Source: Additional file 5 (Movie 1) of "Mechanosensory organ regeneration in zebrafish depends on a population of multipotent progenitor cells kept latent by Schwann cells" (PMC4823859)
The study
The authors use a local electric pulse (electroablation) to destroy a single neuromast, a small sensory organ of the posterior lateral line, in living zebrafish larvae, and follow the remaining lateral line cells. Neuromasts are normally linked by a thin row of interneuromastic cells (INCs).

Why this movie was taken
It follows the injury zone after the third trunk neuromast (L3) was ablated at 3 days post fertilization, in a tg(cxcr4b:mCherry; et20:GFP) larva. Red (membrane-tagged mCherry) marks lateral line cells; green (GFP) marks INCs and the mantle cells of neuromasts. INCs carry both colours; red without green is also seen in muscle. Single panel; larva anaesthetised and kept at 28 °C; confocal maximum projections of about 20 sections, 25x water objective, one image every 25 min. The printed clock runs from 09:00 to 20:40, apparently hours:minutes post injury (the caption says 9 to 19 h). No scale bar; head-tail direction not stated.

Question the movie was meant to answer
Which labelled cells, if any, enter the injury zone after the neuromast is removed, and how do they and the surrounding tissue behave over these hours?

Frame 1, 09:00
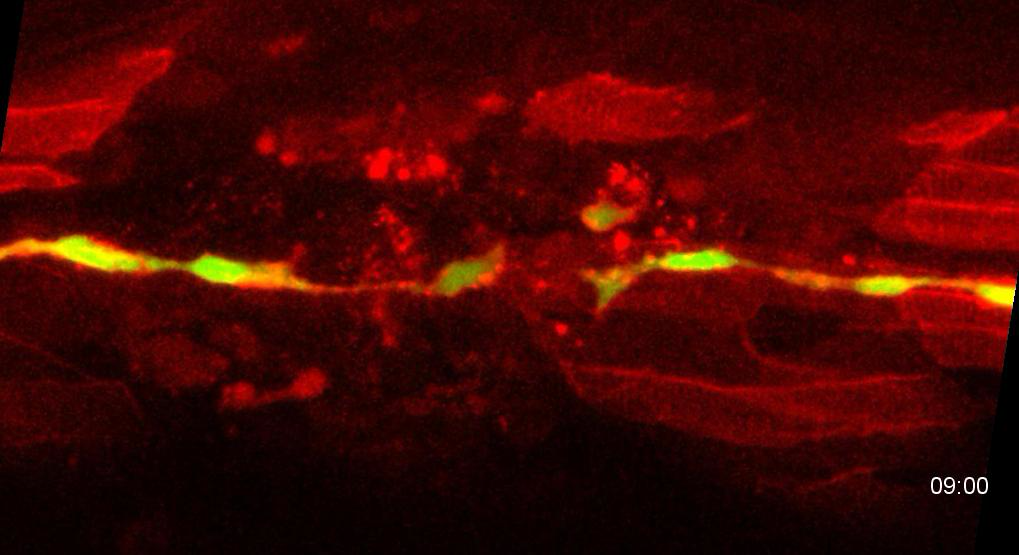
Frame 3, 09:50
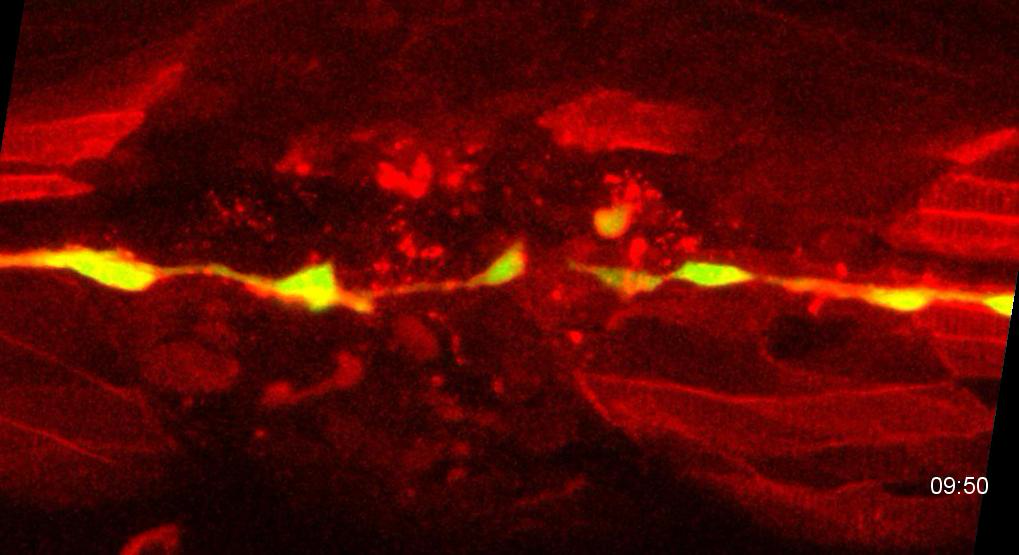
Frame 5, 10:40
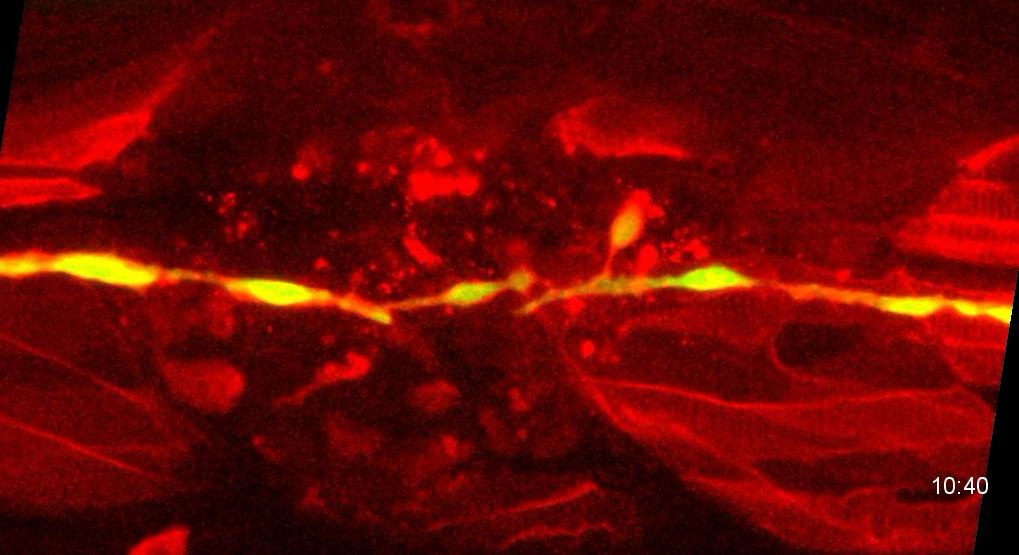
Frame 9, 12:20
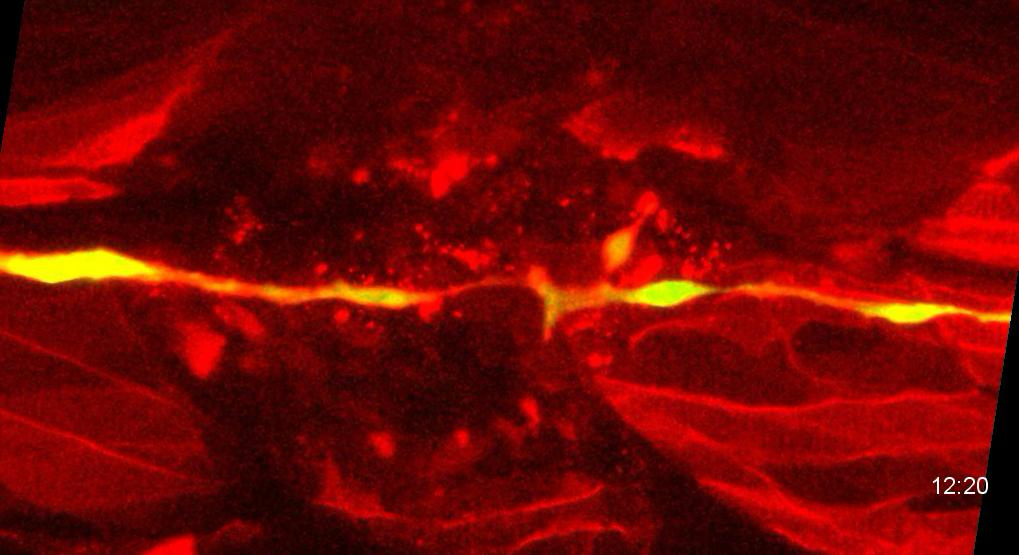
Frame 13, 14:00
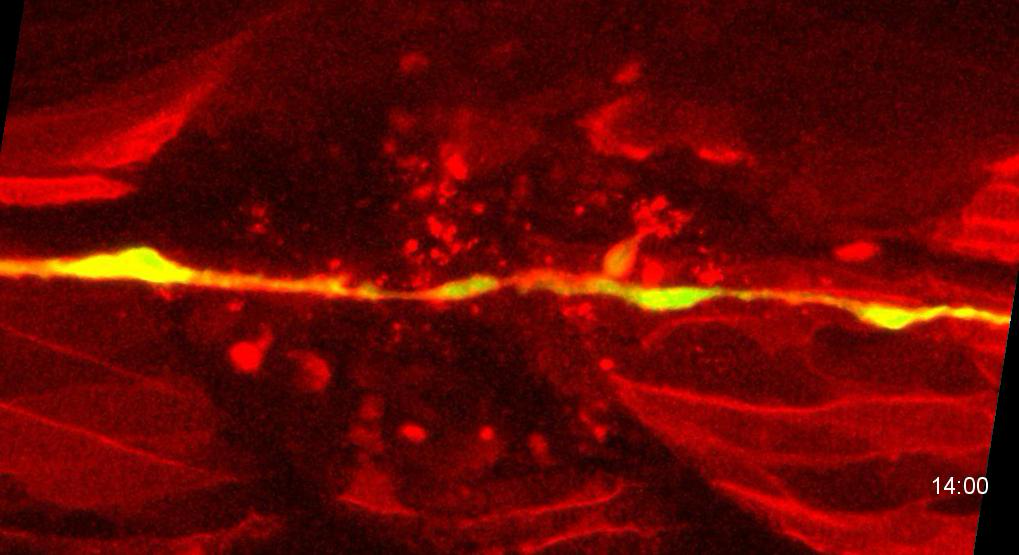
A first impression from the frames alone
A detached labelled cell survives beside debris and probably rejoins the string. A dim GFP, mCherry-positive cell begins isolated among debris, rounds, then becomes spindle-shaped by 10:40 with one process to the string and its other end at the debris cluster. It approaches the string, rounds as another cell passes, and is hidden by 16:30. A body of similar faint GFP is later seen on the string. Reintegration of an isolated survivor, possibly a mantle cell from the destroyed organ, would mean not all cells in the repair string are INCs. The hidden interval prevents proof.

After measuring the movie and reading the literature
A stray survivor cell reaches the repair string
In one filmed zebrafish larva, one labelled cell left among the debris after a sense organ was zapped away stayed intact for seven hours and reached the thin string of cells bridging the wound; it may have joined the string, but it was hidden at the key moment and the tests cannot prove it.

What cannot be shown comes first. This is one cell in one larva. It is hidden at the decisive frame, and no test proves that what later lies on the string is the same cell. The two other movies opened cannot test it.

The study destroys a neuromast and concludes that interneuromastic cells (INCs) from the two cut string ends refill the gap. In this movie a further labelled cell is seen. At 09:00, beside red debris above the right-hand cut end, lies a cell with both labels and no green link to either end.

Seen: it keeps a GFP-filled body in 18 of 18 frames up to 16:05, rounds, becomes a spindle by 10:40, and sends one thin process to the string and another into the debris. Its distance to the string ridge falls from about 57 to about 20 pixels. It touches the string in projection near 14:00-14:25, as a brighter string cell slides in beside it.

Inferred: from 16:30 it cannot be separated from the bright cell. Within four frames a broad dim patch lies on the string about 70 pixels to the right and persists. Its dim GFP (55-60 thousand) is near the cell's last value (64 thousand), string edge included. It exceeds same-frame windows elsewhere in 7 of 8 late frames. Against this, the right strand already reached 43-62 thousand before the merge, and only 5 of 8 late frames exceed that maximum. Total GFP did not fall when the cell was hidden, but the scatter is as large as the cell itself, so that test does not decide. I put lasting incorporation at 0.5.

The main rival is late death (0.35). The cell lost about 40% of its GFP and shrank while the string did not dim. No fragments or swallowed GFP were seen.

Untested: its origin and what moved it. ET20 labels INCs and mantle cells, and filming began nine hours after injury. A torn-off INC is the simpler reading.

The paper's passages say no primordium-derived cells remain in the gap and do not mention this cell. Of the figures opened, only Additional file 1B, one larva at 2 h, shows an isolated GFP patch in the gap, of unknown fate. Nearest known work shows surviving neuromast cells refounding an organ in place. What is new is one off-line survivor reaching the INC string. It does not overturn the transplanted-INC lineage evidence.

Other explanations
1. Late death or clearance near 16:30, the patch being part of a string cell: 0.35. For: 40% loss of integrated GFP, shrinking, red membrane less crisp, red GFP-negative cells close by; dim right-strand windows of 43-62k before the merge. Against: no fragments, no GFP seen in red cells; no loss of total GFP at frame 19, though that test is weak.
2. Overlap in projection only, the cell staying at another depth: 0.1. For: no z data. Against: no separate off-line body in the last 11 frames.
3. Origin as a displaced INC, compatible with rejoining: 0.65 on origin. For: string ends were torn nearby. The marker cannot decide.
4. Phagocyte carrying swallowed GFP: under 0.05. Against: GFP fills body and processes; nearby phagocyte-like cells have none.
5. Bleaching, drift, or repeated/spliced frames: under 0.03. String GFP stable or rising, small step drift, frames differ.

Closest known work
Nearest: PMC5903862 (laser ablation; passages read). Same: surviving neuromast cells act as founders (as few as four) and reconstitute an epithelium; after complete ablation only an INC thread remains. Differs: founders stay at the organ site. What is left as new is one off-line survivor reaching, and perhaps entering, the INC string after a supposedly complete ablation.
PMC4823859 (source; passages and figures read): same movie; string closure by INCs, no off-line survivor.
PMC3933190 (electroablation method; passages read): complete disappearance of neuromast cells, 55.8 um INC gap.
PMC9285731 (passages read): INC and macrophage contact; no detached survivor there.
Four other searches listed nothing closer.

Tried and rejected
Automatic segmentation followed the cell only to frame 11; later positions were set by hand. Green/red ratio was rejected as an identity test because red saturates (up to 40% of the cell's pixels) and includes muscle. A distance-transform search crashed after frame 10 and hit many string edges. Column-wise dim thickness is not unique to the patch: frame 19 has a run of 39 px at x 289-345, and the right strand has 17-21 px runs at x 801-881 before the merge. Mass balance was non-discriminating, and the pre-merge right-strand null weakened the patch evidence; incorporation was lowered from 0.6 to 0.5. Failed fixed-reference drift values were not used.

